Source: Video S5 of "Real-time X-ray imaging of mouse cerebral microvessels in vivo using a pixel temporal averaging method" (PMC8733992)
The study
The authors film iodine contrast agent passing through brain blood vessels of living, anaesthetised adult male ICR mice by X-ray projection, and compare ways of processing the image sequences with respect to tissue movement (breathing, heartbeat) and random noise.

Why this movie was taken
It belongs to the test with a laboratory micro-focus X-ray tube (tungsten target, 80 kV, 500 µA) instead of synchrotron X-rays. Single grey-scale panel, no fluorescent marker; grey level reflects X-ray absorption. The frames appear to be processed by conventional temporal subtraction (a mask image without contrast agent is removed), but the caption does not say so. Whether vessels with agent should look bright or dark is not stated. Acquisition was 5 frames per second (200 ms exposure), effective pixel size 26 µm; no clock or scale bar is visible, and the movie's playback sampling is not stated.

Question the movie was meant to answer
With a laboratory X-ray source, what can be seen of the brain vessels during contrast agent injection, and what else changes in the image?

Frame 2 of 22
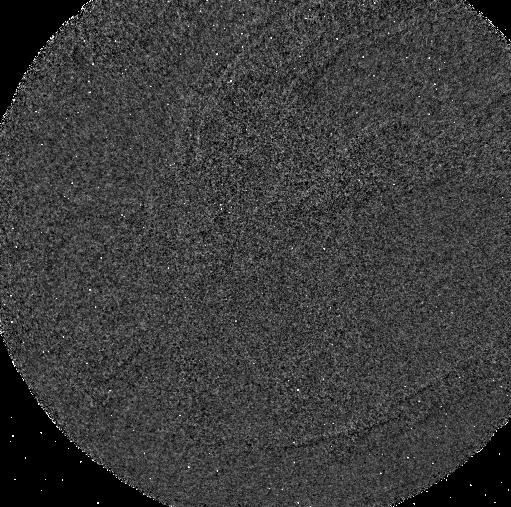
The mouse brain is fed by the internal carotid and vertebral arteries, which join at the circle of Willis and branch into cerebral and surface arteries, then penetrating arterioles and capillaries, before blood drains through veins into the dural sinuses. Iodine agent travels in the plasma and, with an intact blood-brain barrier, stays inside the vessels, so its extra X-ray absorption should trace the path of flow. In mice a bolus is known to cross the brain within roughly a second or a few, giving only a handful of images at 5 per second. The experiment asks whether the agent can be picked out while breathing and heartbeat shift the head.

At this moment the vessels hold no detectable agent: no branching tree stands out from the grain, which fits a circulation still before the bolus, although small or dilute vessels could be lost in the photon noise. The first frame is perfectly uniform, as expected if it is the agent-free reference subtracted from itself, so later frames show what has changed in the head since then. The animal has already moved slightly, because a thin curved head contour shows a paired dark and light edge, with fainter arcs deeper in the head. These are probably bone or skin borders displaced slightly by breathing, not vessels. The grain is coarser over one part of the head, probably where thicker skull and tissue let fewer X-rays through.

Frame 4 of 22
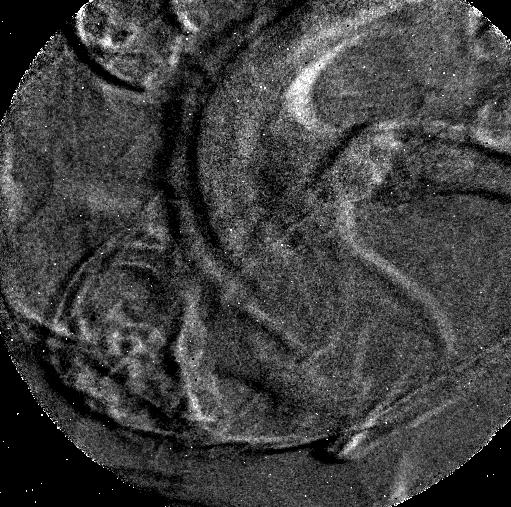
The mouse's head has moved abruptly, and this tissue displacement, more than blood flow, probably explains most of the new contrast. The skull and neighbouring bones shifted only faintly at first, then by frame 4 long, smooth borders appear across the whole head with paired dark and light edges, as expected when dense bone no longer overlies its mask position. The lower contour seen earlier is now much stronger, supporting its reading as a head border. Mottled areas are probably complex bone or teeth.

A breath, a twitch or a reaction to injection could move the head this way; the frames cannot tell which. Iodine may also have arrived: the bright crescent and the slender curved band running from mid-head toward the lower border have less obvious dark partners. Either could be a filled vessel, but shifted bone fits too. No branching tree traces a vascular route, so arterial filling is not established.

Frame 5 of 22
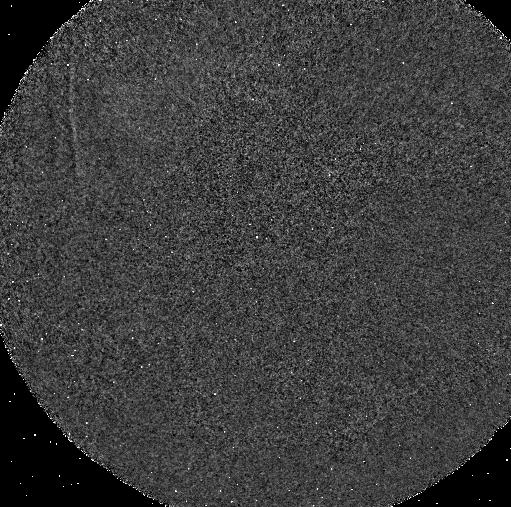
The mouse's head has returned almost exactly to its mask position, so the displacement was brief and reversible. Every strong border of the previous frame, including the paired bone edges and the mottled areas, has vanished together, leaving grain and one faint, near-vertical line toward the upper left edge, probably a slight residual shift. A breath fits well: anaesthetised mice typically take short, sharp breaths separated by longer pauses, so one 200 ms exposure could catch the head displaced and the next catch it at rest. A single twitch remains possible until the pattern repeats.

The crescent and slender band disappeared too, which weakens my earlier suggestion that they might be filled vessels. Iodine should wash out gradually and pass on into veins, not clear everywhere in step with the bones, although skipped frames or a changed mask cannot be excluded. The cerebral vessels still show no detectable agent.

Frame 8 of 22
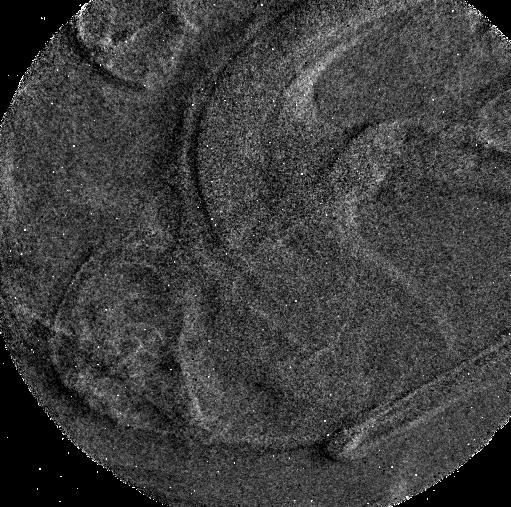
The mouse's head has been displaced again, which strengthens the case for a repeated breath rather than a single twitch. For two frames after the last return it stayed near its mask position, with only the faint line at one edge and a weak lower contour showing. By frame 8 the paired bone borders and mottled areas had reappeared together, at about half their strength in frame 4. If no acquired frames were skipped, the four-frame interval is 0.8 s, or about 75 breaths per minute. That is plausible under anaesthesia: mean rates near 70 are reported under propofol, but well above 150 under light volatile anaesthesia (PMC8493718), and two events do not prove a rhythm. Heartbeat is a poorer explanation: a mouse heart usually beats several times a second, so each 200 ms exposure would blur about one or two beats.

The crescent and slender band also came back with the bones, so they are probably displaced skull or soft-tissue borders rather than iodine-filled vessels. Iodine itself may just be arriving under cover of this breath: beyond what the frame 4 bone pattern explains, faint extra absorption remains where a track enters at the field edge and at a spot beside the mottled bone. It was absent at rest in frames 5 to 7. The bone edges make this uncertain, and no connected vascular tree is established.

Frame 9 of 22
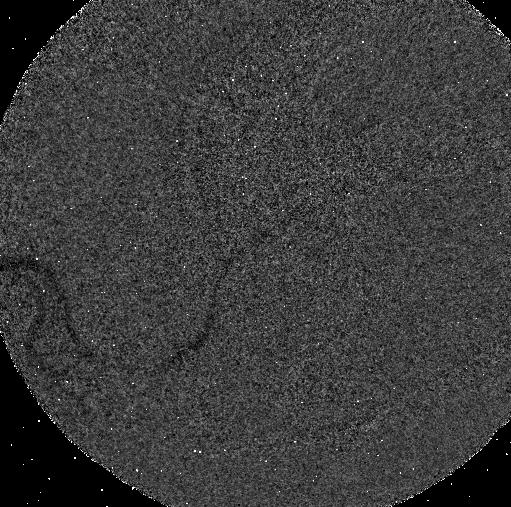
Iodine agent has probably now entered the larger vessels of the head, the first convincing sign of the bolus. The head is back at rest, with the paired bone borders and the crescent gone, yet two smooth, winding dark tracks remain that were absent in the earlier resting frames. One enters at the edge of the field and arches over with two limbs; the other curves from mid-head down the far side of the mottled bony region. Neither has the bright partner expected of a shifted bone edge, and darkness fits added absorption by iodine, so filled vessels probably read dark here.

Their calibre and sudden filling suggest arteries, perhaps carotid branches, but one frame cannot give flow direction or exclude veins. No finer cerebral branches stand out; they may be unfilled, or too thin or dilute against the noise. The quick return to rest again fits a brief breath, and shows that vessels are best read between breaths.

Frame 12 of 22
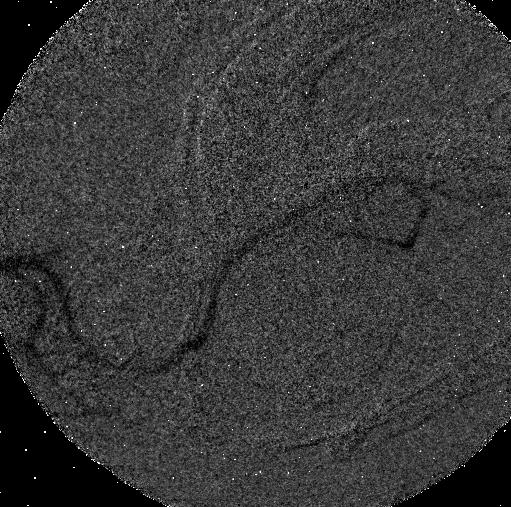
Iodine is filling a connected arterial route through the head, with the filled length growing away from the field edge where the agent first appeared. The two tracks I treated separately now look like one winding course. Their gap closed in frame 10 as agent extended faintly past mid-head, and by frame 11 it reached a sharply bent branch, with thin branches toward the opposite side. This progression supports arterial inflow over venous drainage. Absorption in the trunk's lower bend roughly doubled between frames 9 and 11 and then levelled off at frame 12, as expected once agent-rich plasma has replaced most of the unlabelled blood there.

The trunk is probably carotid in origin, but I cannot tell internal carotid from pterygopalatine or external carotid branches, which supply the orbit and face. Overlying vessels could also merge in projection. No capillary blush or draining vein is evident.

The head stays at rest throughout. Faint arcs over the last two frames resemble the slight offset already present before the agent came, not the broad bone pattern of a breath, so the vessels can be followed undisturbed.

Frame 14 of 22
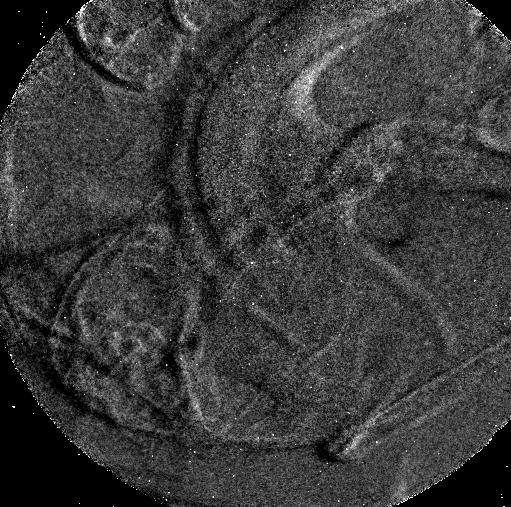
Iodine is entering a second arterial limb while another breath displaces the head. In frame 13 the winding trunk and its sharply bent branch are still filled, and a new dark stub leaves the stem near the field edge. In frame 14 this limb runs on as a nearly straight band along the near margin of the mottled bone toward mid-head. It fills about four to five frames, or 0.8 to 1 s, after the winding trunk first showed, so the two routes probably receive agent at different rates or dilutions rather than forming one vessel.

At the same moment the skull borders, mottled bone and bright crescent return together, and their unequal absorption breaks up the older arterial course. A dark spot remains near the corner of the bent branch and another near the trunk's lower bend, both shifted together by roughly 0.2 mm (at 26 µm per pixel) toward the side where the stem enters. Agent therefore persists and is masked rather than washed out.

This full displacement comes six frames after the last, not four, so breathing may be irregular, or frames may be missing. The broader new dark curves beside the crescent follow bone edges, so I would not count them as newly filled vessels.

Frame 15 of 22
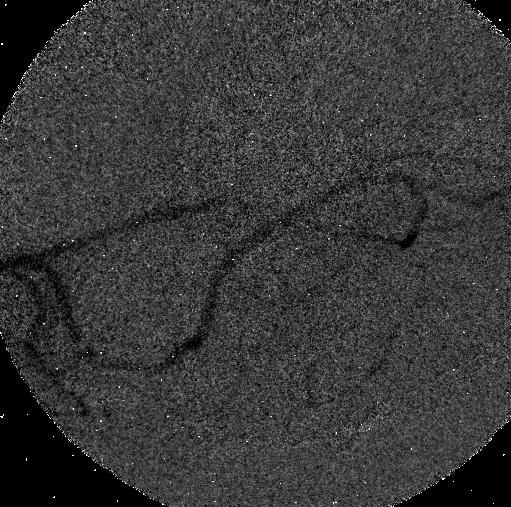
The arteries still carry iodine, and the head has returned to rest with the bone edges gone, confirming that the last breath hid the agent rather than interrupting its delivery. The dark spots seen through that breath now fall on the trunk's lower bend and the corner of the sharply bent branch. They probably mark places where a vessel turns along the beam or overlaps another, lengthening the X-ray path through iodine.

Without the bone edges, the second limb stands clear, so the arterial stem near the field edge appears to split into a straighter limb toward mid-head and a looping limb that crosses the head to the bent branch. The loop filled first and was already near its full darkness when the straighter limb appeared. Unequal sharing has a known parallel: in rats, agent injected slowly into the carotid upstream of the pterygopalatine artery streams mostly to extracranial vessels (PMC4015060). Whether that happens here is a guess. Finer branches continue beyond the bent branch toward the opposite side, possibly supplying orbit or face. Very faint lines lower in the head might be small cerebral branches, but they barely exceed the noise. No washout, clear capillary blush or draining vein is evident, so the agent still appears mainly arterial.

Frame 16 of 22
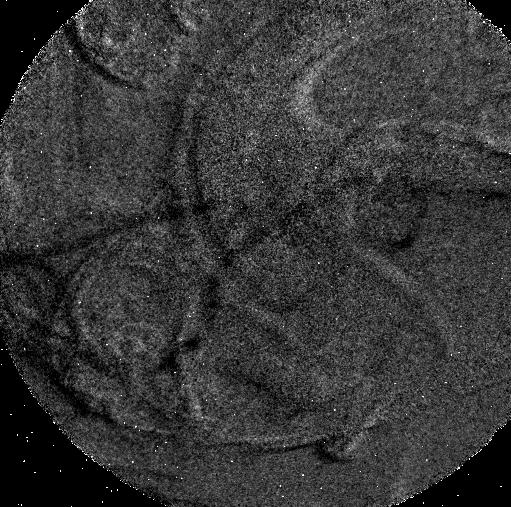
The mouse's head is displaced again, probably by another breath, while the arteries still hold iodine. The skull borders, mottled bone and crescent return together, but the dark spots at the trunk's lower bend and the corner of the bent branch stay almost where they lay at rest. The arterial stem and its straighter limb also remain traceable. The movement is therefore probably small: dense bone needs only a slight shift to leave strong residual edges, and these now fragment the looping limb and hide its finer branches.

This displacement comes only two frames after the last, so full displacements are now separated by four, six and two frames. Breathing may be irregular or quickening, or brief breaths may be caught unevenly by the exposures or by skipped frames. The new near-vertical dark lines in mid-head have bright partners and fit bone edges, not veins. Washout or venous filling cannot be judged until the head settles.

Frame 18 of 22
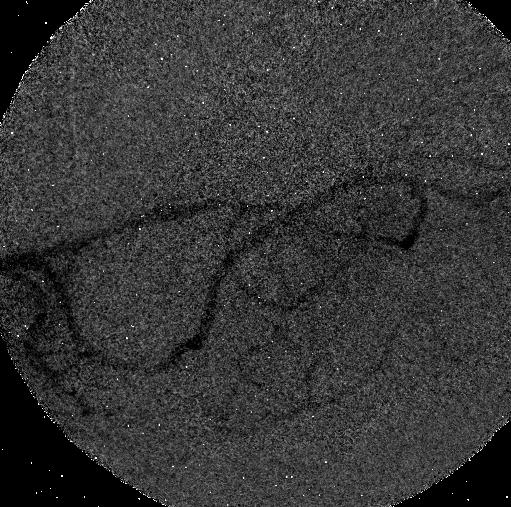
The agent has probably advanced into smaller arterial branches while the larger arteries stay filled, so inflow seems to continue. With the head at rest again at frame 18, the stem, both limbs and the sharply bent branch are dark and continuous. Finer vessels now stand out too: an arc beneath mid-head, thin lines lower in the head, and a small winding vessel beside the stem. This supports the faint lower lines I doubted at frame 15 as real vessels, since they persist without bone edges. They are possibly cerebral branches, but overlying scalp or facial arteries, or early veins, cannot be excluded.

The tissue between the resolved vessels has also begun to darken, most strongly around the bent branch and more weakly across the region holding the fine lines, while areas on the far side of the straighter limb and outside the head change much less. This fits a capillary blush, iodine spread through vessels too small to resolve, although it could include muscle or face as well as brain. There is no clear washout or identifiable draining sinus.

The displacement lasted through frame 17, where the bone borders strengthened and another head contour appeared, so this breath was probably longer, or straddled two exposures. The near-vertical dark lines vanished with the bone edges, confirming that they were not veins.

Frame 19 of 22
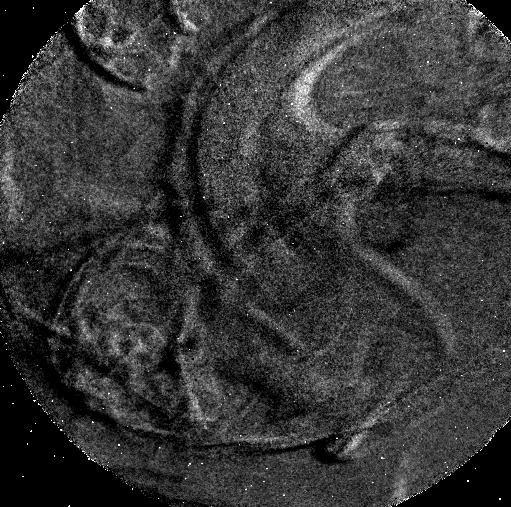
The mouse's head is displaced again, probably by another breath, before the newly visible small branches could be followed any further. Skull borders, mottled bone and the bright crescent return together and strongly, including the rounded bony structure seen in earlier displacements. The arteries' own dark spots shift together by roughly 0.3 mm (at 26 µm per pixel) toward the side where the stem enters, farther than at frames 14, 16 or 17, so this is the largest movement since agent arrived.

The arteries still hold iodine. The stem remains dark where it enters the field, and weaker dark spots persist near the trunk's lower bend and the corner of the bent branch. Their reduced contrast is not good evidence of washout, because shifted bone overlaps the same places. The broad dark curves beside the crescent have bright partners and repeat the earlier bone edges, so they are not venous filling.

Only one resting frame separated this displacement from the last. Breathing may have quickened, perhaps in response to the injection or lightening anaesthesia, but uneven frame sampling could give the same pattern.

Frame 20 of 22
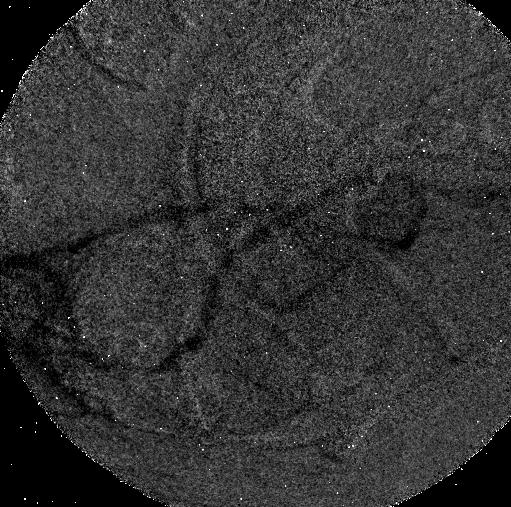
The arteries are still being supplied with iodine, because the whole route reappears as the head settles: the stem, its straighter limb, the looping limb and the bent branch with its dark corner. The weak contrast in the previous frame was therefore masking by shifted bone, not washout. The arc beneath mid-head also returns after the breath, strengthening the case for a real small vessel, although its identity remains uncertain.

The head has not fully returned to its mask position. Faint remnants of the crescent, the near-vertical paired line and the lower contour remain, so the finest lines near them are unsafe to call vessels.

If no frames were skipped, the larger arteries have now held agent for about 2.2 s since frame 9. That suggests a sustained injection rather than a short bolus. The large arteries have darkened little since frame 11, yet the tissue enclosed by the bent branch and below mid-head is darker than at frame 18. This lag fits agent accumulating in capillaries and small veins downstream of steadily filled arteries. No large draining sinus can be identified.

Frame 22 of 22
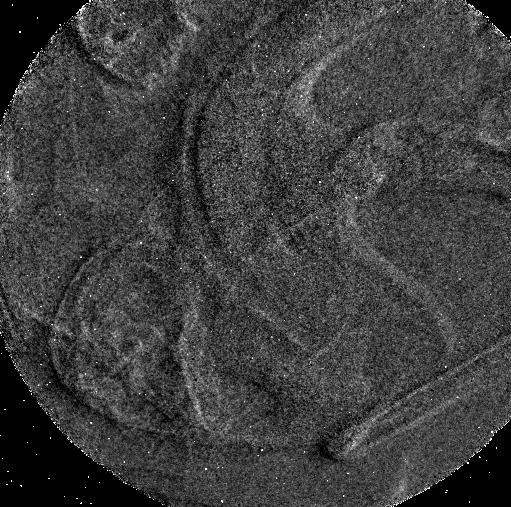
The circulation reaches its fullest visible loading at frame 21, then every trace of agent is missing in frame 22. At rest in frame 21 the stem and both limbs are filled, and the arc beneath mid-head now joins the branches on either side, supporting a real vessel over a bone edge. The diffuse darkening around the bent branch and below mid-head is stronger than in any earlier frame, which fits capillaries and small veins still gaining iodine. A fine line inside the lower head border has also darkened and could be an early draining vein, though an artery or bone edge remains possible.

In frame 22 the head is displaced, but masking does not explain the change: the stem at the field edge, the spots at the lower bend and bent branch, and the diffuse blush have all gone, and overall brightness is back at its level before agent. Large arteries might clear quickly once injection stops, but tissue that was still darkening should not empty completely within 200 ms. Frame 22 is therefore probably not the next moment: it may be an agent-free frame out of order, or follow a long unrecorded gap. The dark line toward the opposite side resembles bone edges seen in agent-free displacements, so it is not evidence of agent. Washout and a full venous phase remain unrecorded.

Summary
Blood carries iodine agent through the arteries of the mouse's head, where it absorbs X-rays, while breathing repeatedly shifts the skull. Times assume 0.2 s per frame with none skipped, counting frame 1, the agent-free reference, as zero. The head was displaced at frames 4 and 8 (0.6 and 1.4 s), probably by breaths, and settled back each time. Agent may have begun to arrive under the second breath and was plain in large vessels at frame 9 (1.6 s). By frame 11 (2.0 s) it had advanced from the field edge along a looping limb to a sharply bent branch, which favours arterial inflow. A second, straighter limb filled only at frames 13 to 15 (2.4 to 2.8 s). By frame 18 (3.4 s) finer branches were filled and the tissue between vessels had begun to darken, probably a capillary blush, which strengthened through frame 21 (4.0 s) while the large arteries stayed nearly steady. Displacements at frames 14, 16–17 and 19 masked vessels that reappeared at each rest. Frame 22 shows a displaced head without arteries or blush. So complete a loss in one step is implausible as washout, so the frame is probably out of sequence or follows a gap.

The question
With the laboratory source, the larger arteries of the head are clear between breaths, as dark tracks in frames 9–13, 15, 18, 20 and 21. Frames 18 and 21 best show the finer branches, including an arc beneath mid-head. Whether these are cerebral arteries or vessels of the face, orbit or scalp cannot be settled in one projection. Single capillaries are not resolved, but diffuse darkening probably reports their filling. The other main change is head movement: displaced bone leaves paired edges before agent is plain (frames 4 and 8) and after (14, 16–17, 19), hiding vessels. The arteries themselves shift by only about 0.05 to 0.3 mm in these later breaths, at 26 µm per pixel, so small movements leave strong bone edges. Grain limits the finest branches throughout.

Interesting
First, the arteries level off by about frame 11 while the tissue keeps darkening to frame 21, as expected if agent passes on into capillaries and small veins. I am fairly sure of the darkening, less that it is brain rather than muscle or face. The missing agent in frame 22 prevents any reading of washout. The original frame order with injection times, and longer filming, would test both.

Second, displacements after agent arrives come at uneven and sometimes shorter intervals. The injection or lightening anaesthesia could have altered breathing, but with so few events, and possible skipped frames, confidence is low. A respiration sensor with saline and iodine injections would separate these causes.

Third, the looping limb fills about 0.8 to 1 s before the straighter limb and crosses the mottled bone in projection. If that bone is the tympanic bulla, the loop might be the pterygopalatine artery, which in mice passes through the middle ear, and the straighter limb the internal carotid. In rats, slow carotid injection upstream of the pterygopalatine artery sends most agent to extracranial vessels (PMC4015060), and the ophthalmic artery arises from a pterygopalatine branch (PMC6691378), which would fit a loop filled early. This is a guess. Micro-CT angiography, or injection with the pterygopalatine artery tied, would test it.

